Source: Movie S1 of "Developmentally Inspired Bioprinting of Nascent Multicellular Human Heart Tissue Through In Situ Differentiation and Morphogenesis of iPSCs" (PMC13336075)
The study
The authors print undifferentiated human iPSCs at high density (150 million cells per mL) in a Matrigel bioink inside a soft agarose granular support bath. The bath is removed by day 3. They then treat the construct itself with small molecules that first activate WNT signalling (CHIR99021) and later inhibit it (IWP-4), a protocol meant to direct cells to mesoderm and then to the cardiac lineage.

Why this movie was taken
It is a live recording of one construct after this treatment. It is plain brightfield with no fluorescent marker, so dense tissue looks dark and brightness reports no molecule. Single panel. The methods describe 30 s videos on an inverted microscope with a 10x objective, on day 14 at room temperature; the exact day, printed shape and frame rate of this file are not stated. No clock or scale bar is visible in the frames supplied. No drug is stated for this movie.

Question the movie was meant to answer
Does the construct show any movement of its own, and if so, where and with what timing?

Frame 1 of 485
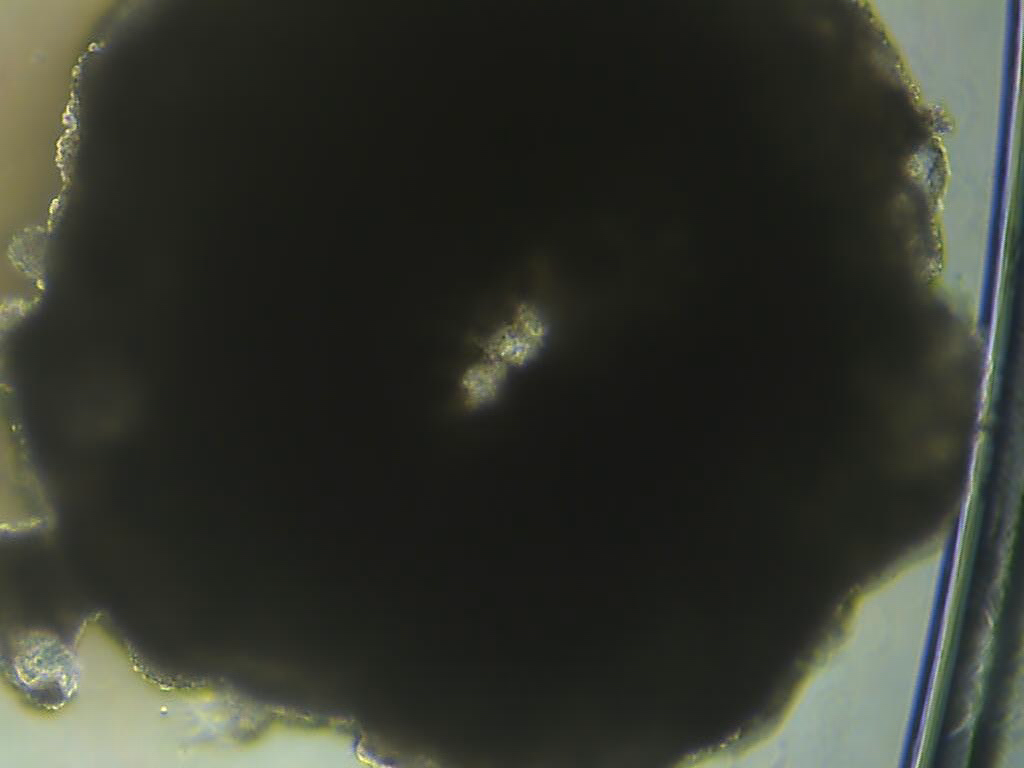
The construct is a solid mass of human cells, grown from densely printed iPSCs and pushed toward heart muscle by switching WNT signalling on and then off. CHIR99021 inhibits GSK3, so β-catenin accumulates and drives cells into mesoderm; IWP-4 then blocks WNT secretion, which lets mesoderm take the cardiac path. In other iPSC cultures, the resulting immature cardiomyocytes pace themselves: their membranes depolarise spontaneously, calcium enters and triggers further release from internal stores, and sarcomeres shorten. Gap junctions spread the excitation, so a connected tissue can twitch as a unit, though more slowly at room temperature.

The movie asks whether this tissue has reached that stage. Cells and matrix are now packed thickly enough to block nearly all light, except at a small central gap or thin spot. The margin is uneven, with thin, translucent cell layers and rounded, cyst-like buds that probably include non-cardiac cells. One flank meets a straight edge, probably the vessel wall, which could restrain it.

A single frame cannot show beating, and form alone does not identify cardiomyocytes. Contraction inside the opaque core would be visible mainly as repeated displacement of the margin, the buds or the central gap; drift would instead carry everything together without recoil.

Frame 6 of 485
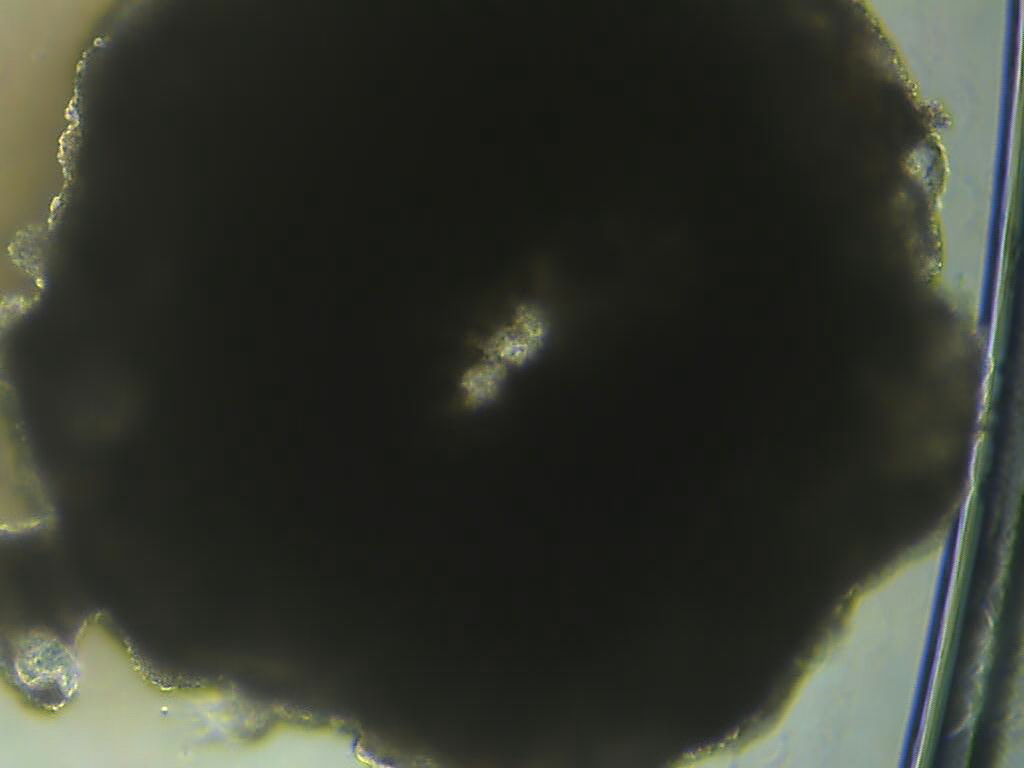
The construct contracts: frame 6 catches it near the peak of its first beat. Motion begins at about frame 3, and within three frames the thin upper margins on both flanks draw toward each other and toward the upper end of the construct, by about half a percent of its visible width. The free margin below the wall contact is pulled the same way, about half as far, while the wall itself stays still. Neither drift nor a moving stage would give flanks that converge beside a fixed wall, so the tissue is shortening across itself.

The margins move together to within about a frame, which suggests that excitation is shared across much of the mass, as gap junctions would allow, although passive pulling through a connected tissue could look similar. If the file runs for about 30 s, the rise takes roughly 0.2 s, a plausible time for calcium entry and release to load immature sarcomeres. The central gap and the stalked bud hardly move, so the strain is greatest toward the upper margins. The movement is muscle-like, but brightfield does not identify the cells.

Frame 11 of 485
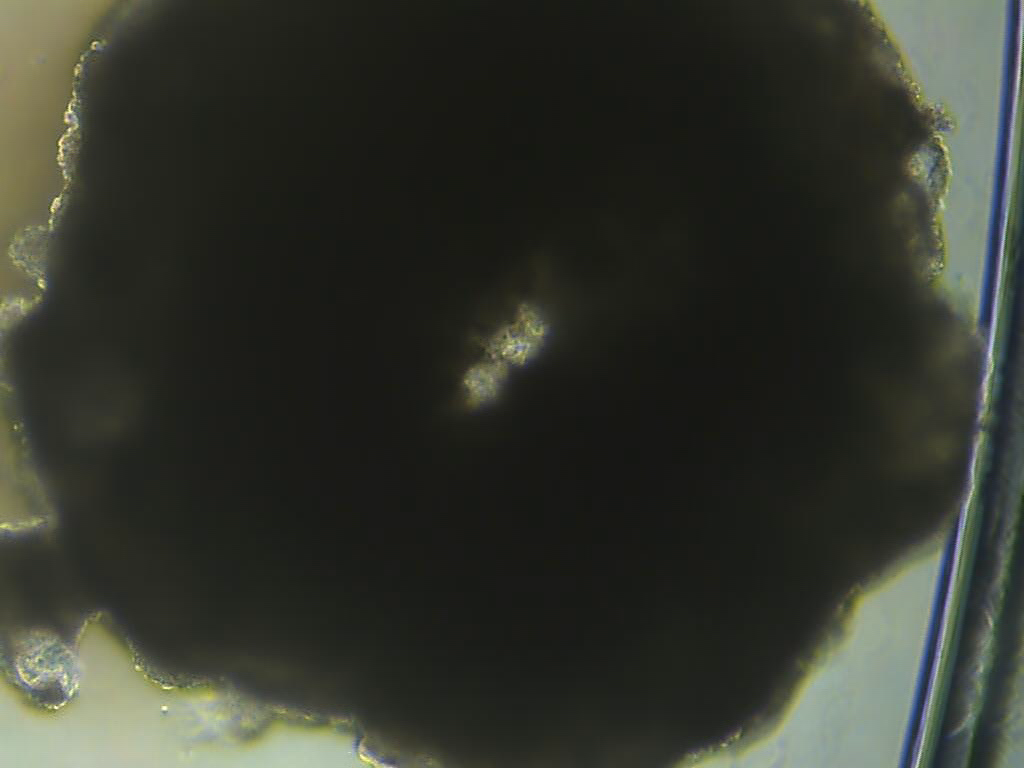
The construct relaxes, then makes a second, different movement. By about frame 9 the flanks and the margin below the wall contact have sprung back most of the way, as expected once calcium is pumped out and sarcomeres let go. If the file lasts 30 s, the contraction lasted about 0.3 s at half height.

At frames 10 and 11, the central gap and the stalked bud, which barely took part in the first pull, move together toward the wall by roughly 0.2% of the construct's width. The upper flank joins them and the wall stays put. This is not a repeat of the first contraction: the flanks do not converge, and most of the visible tissue is carried the same way.

Two explanations fit. The construct may swing back passively after its first pull, or a second contracting region, outside the field or hidden in the opaque mass, may fire about six frames (0.4 s) later and drag the visible part along. One cycle cannot separate these.

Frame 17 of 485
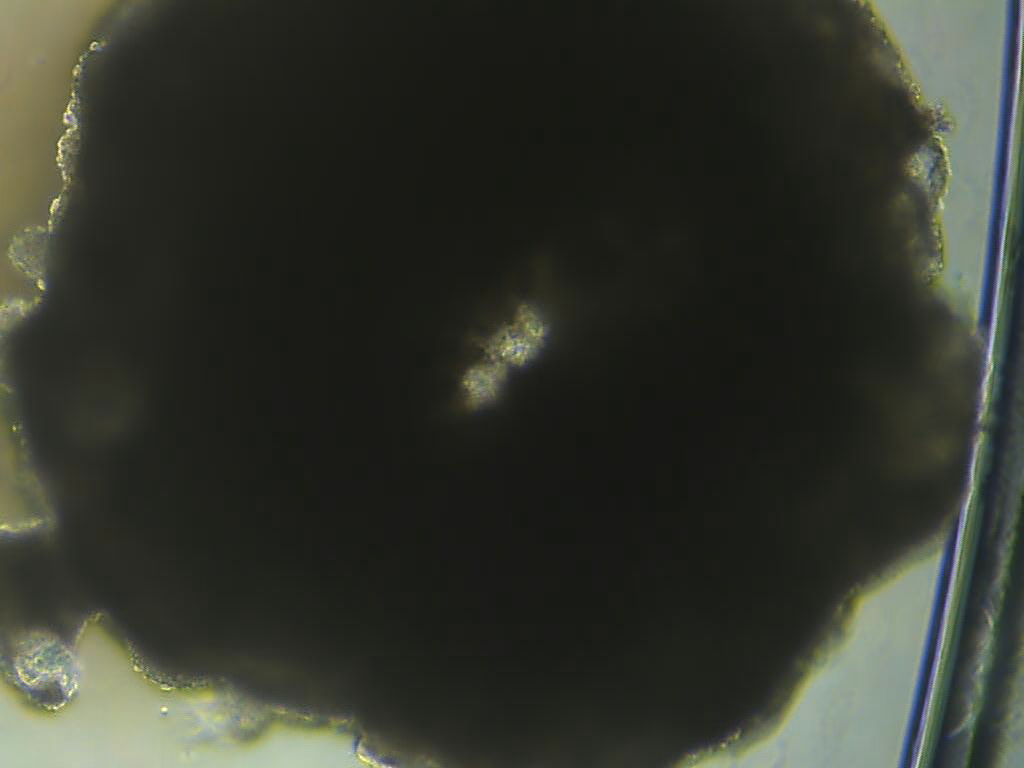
The construct completes its second movement and comes back to rest. The central gap, the stalked bud and the free flank stay shifted toward the wall until about frame 14, then slide back together by about frame 17. Because the gap and the distant bud travel as one, the mass is being carried nearly as a single body.

No new contraction starts. The upper flanks and the margin below the wall contact hold near their resting positions after recoiling. If the file lasts about 30 s, the whole mechanical cycle, pull, recoil, shift and return, has taken a little under one second. The return of every part to nearly the same place means the tissue behaves elastically and is not being permanently deformed by one beat. The dense core itself is too featureless to follow, so force generated there can be read only from the edges and the gap.

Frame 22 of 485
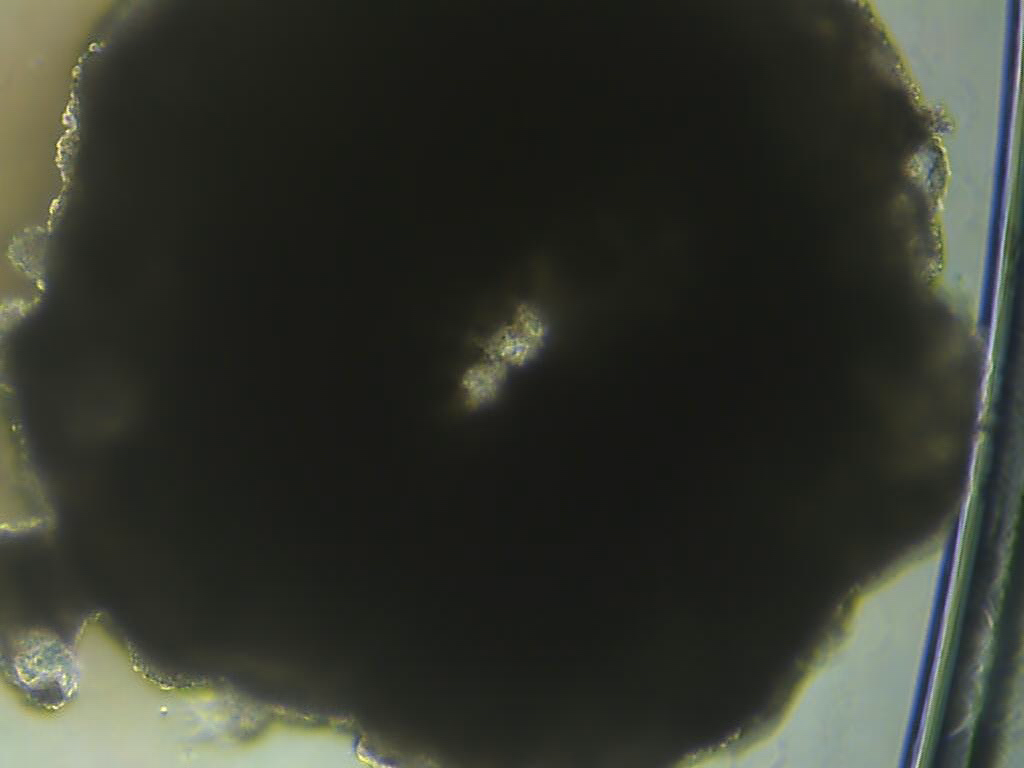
The construct is resting between beats. The thin-walled pocket, the upper flanks, the central gap and the margin below the wall contact all hold still to within frame-to-frame variation, so no new contraction starts here.

If the file lasts about 30 s, this stretch covers about 0.3 s, and frame 22 comes about 1 s after the first peak. In other iPSC-derived heart muscle, this is the time when calcium has been cleared and pacemaking cells drift back toward threshold; the movie shows only the mechanical pause. A quiet pocket wall here says nothing against contractility, because the same wall moved with the first beat. Room temperature should lengthen the pause: iPSC-derived cardiomyocytes beat more slowly as they are cooled (PMC10098744).

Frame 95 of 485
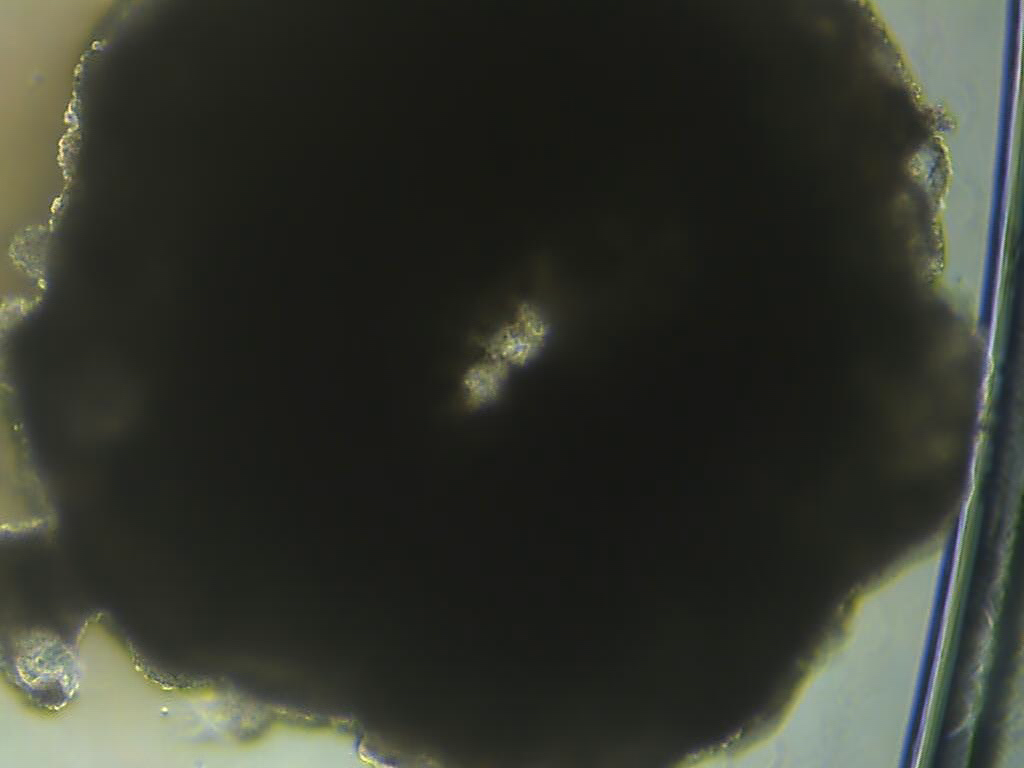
The construct beats in a steady rhythm. Four more contractions peak near frames 27, 48, 70 and 89, spaced 19 to 22 frames apart, or about 1.2 to 1.4 s if the file lasts 30 s. Each time the upper flanks converge and are pulled toward the upper end, and the margin below the wall contact follows about half as far, then recoils. The nearly equal size and spacing suggest a self-paced source that recovers fully between beats.

Each contraction is followed about six frames (0.4 s) later by the second movement, which carries the gap, buds and flanks together toward the wall. Frame 95 falls on one of these, so the offset of the gap and free flank seen there is part of the cycle and not drift. The fixed delay fits either a mechanical swing after each pull or a second contracting region triggered by the first through a slow path.

The tissue touching the wall also slips slightly along it and returns, so the contact restrains the construct without fixing it.

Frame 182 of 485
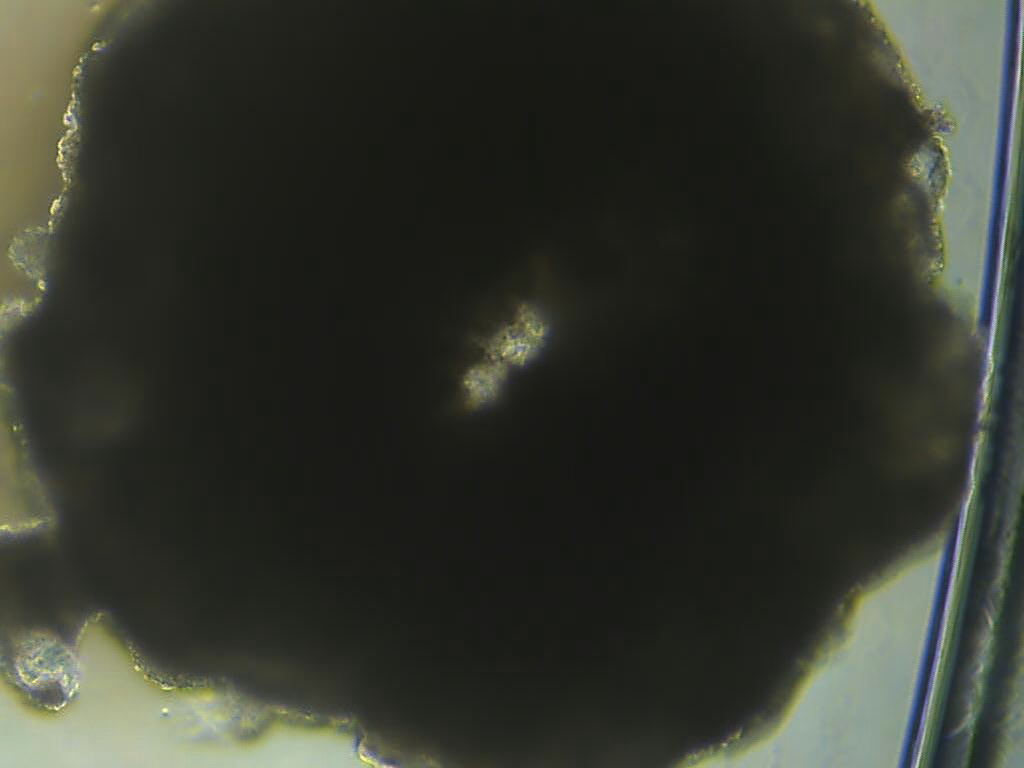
The construct keeps contracting, near frames 105, 127, 153 and 173, but its two movements no longer keep step. The beat at 105 is full-sized and comes early, 16 frames after the last, yet the shift toward the wall fails to follow. At 127 and 153 the shift coincides with the contraction or leads it by about a frame, and at 173 it trails by about three.

A passive swing should follow every pull at a similar delay, so the missing shift and changing delay favour a second contracting region with its own excitation. An early impulse could have reached cells that were still refractory and been blocked there; a rested region might then fire promptly, or from its own pacemaker. This is inference, because no voltage or calcium is recorded.

The rest before 153 is long, 26 frames or about 1.6 s if the file lasts 30 s. Near its end the whole construct jitters for a few frames while the wall stays fixed, probably because the medium was jolted, so timing around this beat deserves less weight. By frame 182 the last shift is fading.

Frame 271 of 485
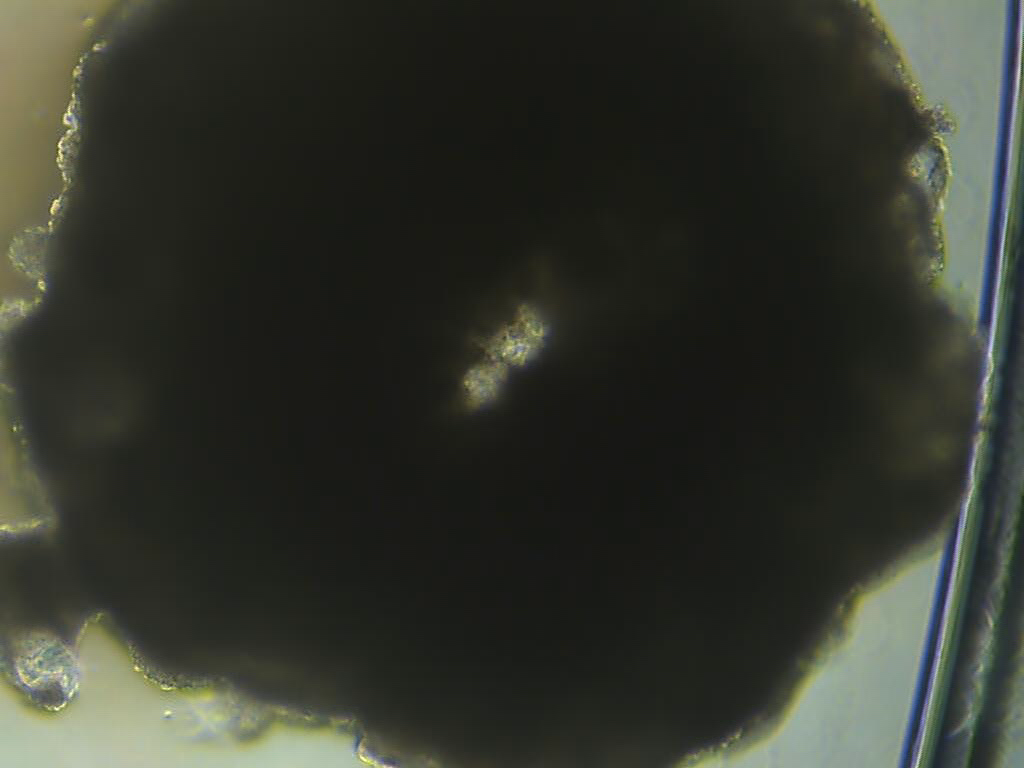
The construct contracts four more times, near frames 193, 214, 236 and 255, at an almost even 19 to 22 frames. The flanks converge by a similar amount each time, so the main contracting region is firing regularly and relaxing fully.

The second movement follows every beat but arrives later and later: about 6, 6.5, 7 and 9 frames after the contraction, having trailed by only about three at frame 173. If the file lasts 30 s, the delay has grown from roughly 0.2 to 0.6 s. Progressive delay is what a weakly coupled junction can produce when each impulse arrives before the tissue beyond has fully recovered. Two regions with slightly different pacemaker rates would also drift apart like this, so conduction is not proved.

The central gap is a good marker of this second event: it hardly takes part in the contraction but moves clearly toward the wall with each shift. By frame 271 it has nearly returned after the latest one. The stalked bud travels with the gap, so its small changes in position are real movement.

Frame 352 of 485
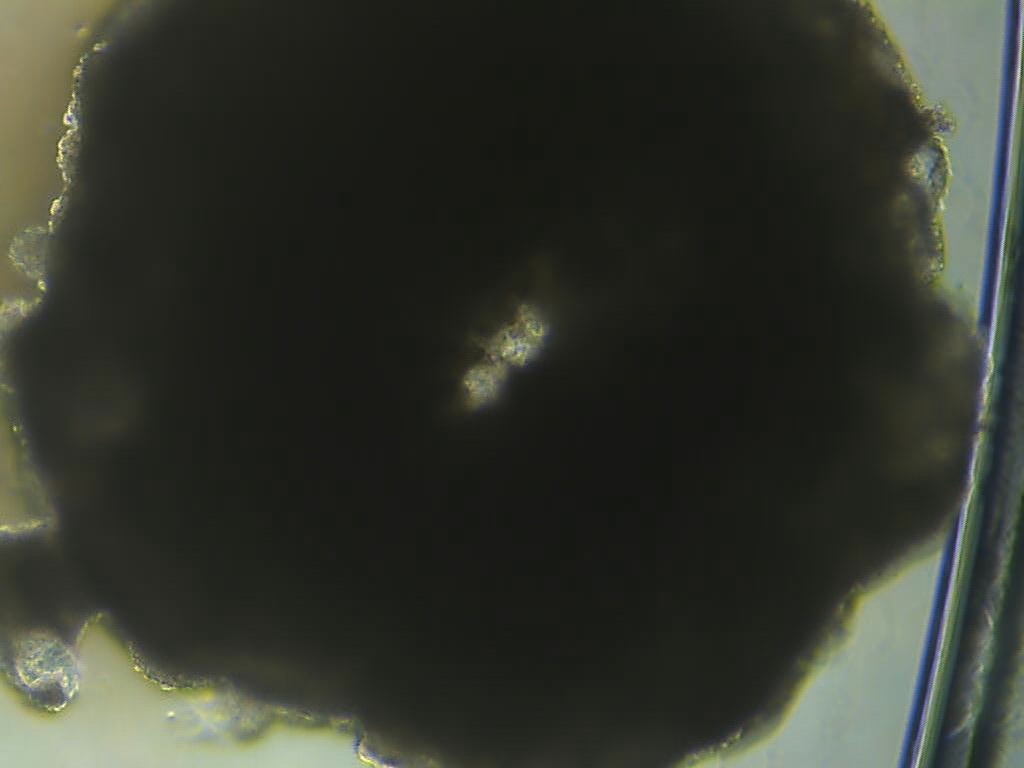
The construct keeps its main beat, near frames 277, 296, 314 and 341, but the second movement drops out once and then resets. At 277 the flanks contract normally and no shift toward the wall follows; the central gap stays at rest. At the next beat the shift returns after only one or two frames, and at 314 the delay is back to about six.

Delays that lengthened from beat to beat, then a missed response, then a short delay resemble Wenckebach-type conduction, in which weakly coupled tissue is driven slightly faster than it can recover. Here it is inferred from movement alone, and two loosely coupled pacemakers remain possible.

The contraction itself also pauses: 27 frames pass between the beats at 314 and 341, about 1.7 s if the file lasts 30 s, after two shorter intervals of 18 to 19. The pacemaker may have fired late, or an impulse may have failed to reach the muscle. After this rest the shift follows in about five frames, a little sooner than at 314, consistent with fuller recovery.

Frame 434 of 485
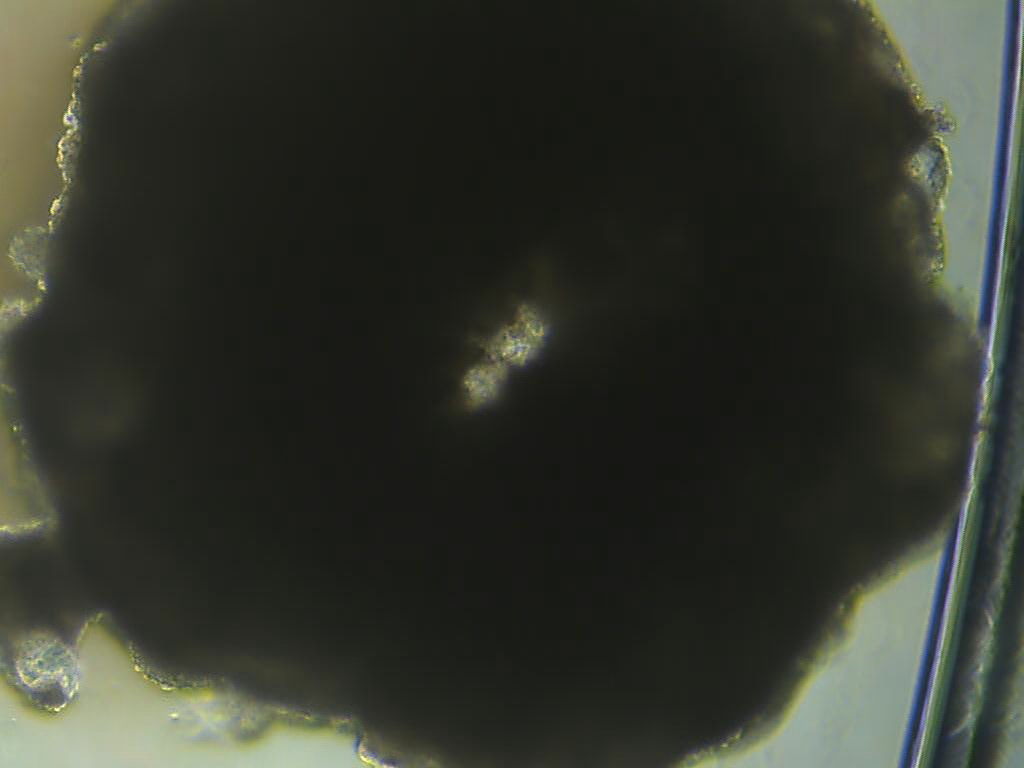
The construct contracts near frames 359, 379, 399 and 423, with flank movement as large as in earlier beats, so there is no sign of fatigue or loss of force. The margin below the wall contact again pulls and recoils with each one.

The second movement repeats its earlier pattern. After the beat at 359 it is late, about eight frames; after 379 it is absent or nearly so; at 399 it returns within about two frames, and at 423 it trails by about four. A failure directly after the longest delay, followed by an early return, makes chance less likely and supports a second region that responds to the first through poor coupling. Sparse gap junctions, a narrow bridge of muscle, or non-cardiac tissue between two muscle areas could each cause that, but none is visible here.

The main interval runs from 18 to 24 frames, about 1.1 to 1.5 s if the file lasts 30 s. By frame 434 the shift after the last contraction is dying away.

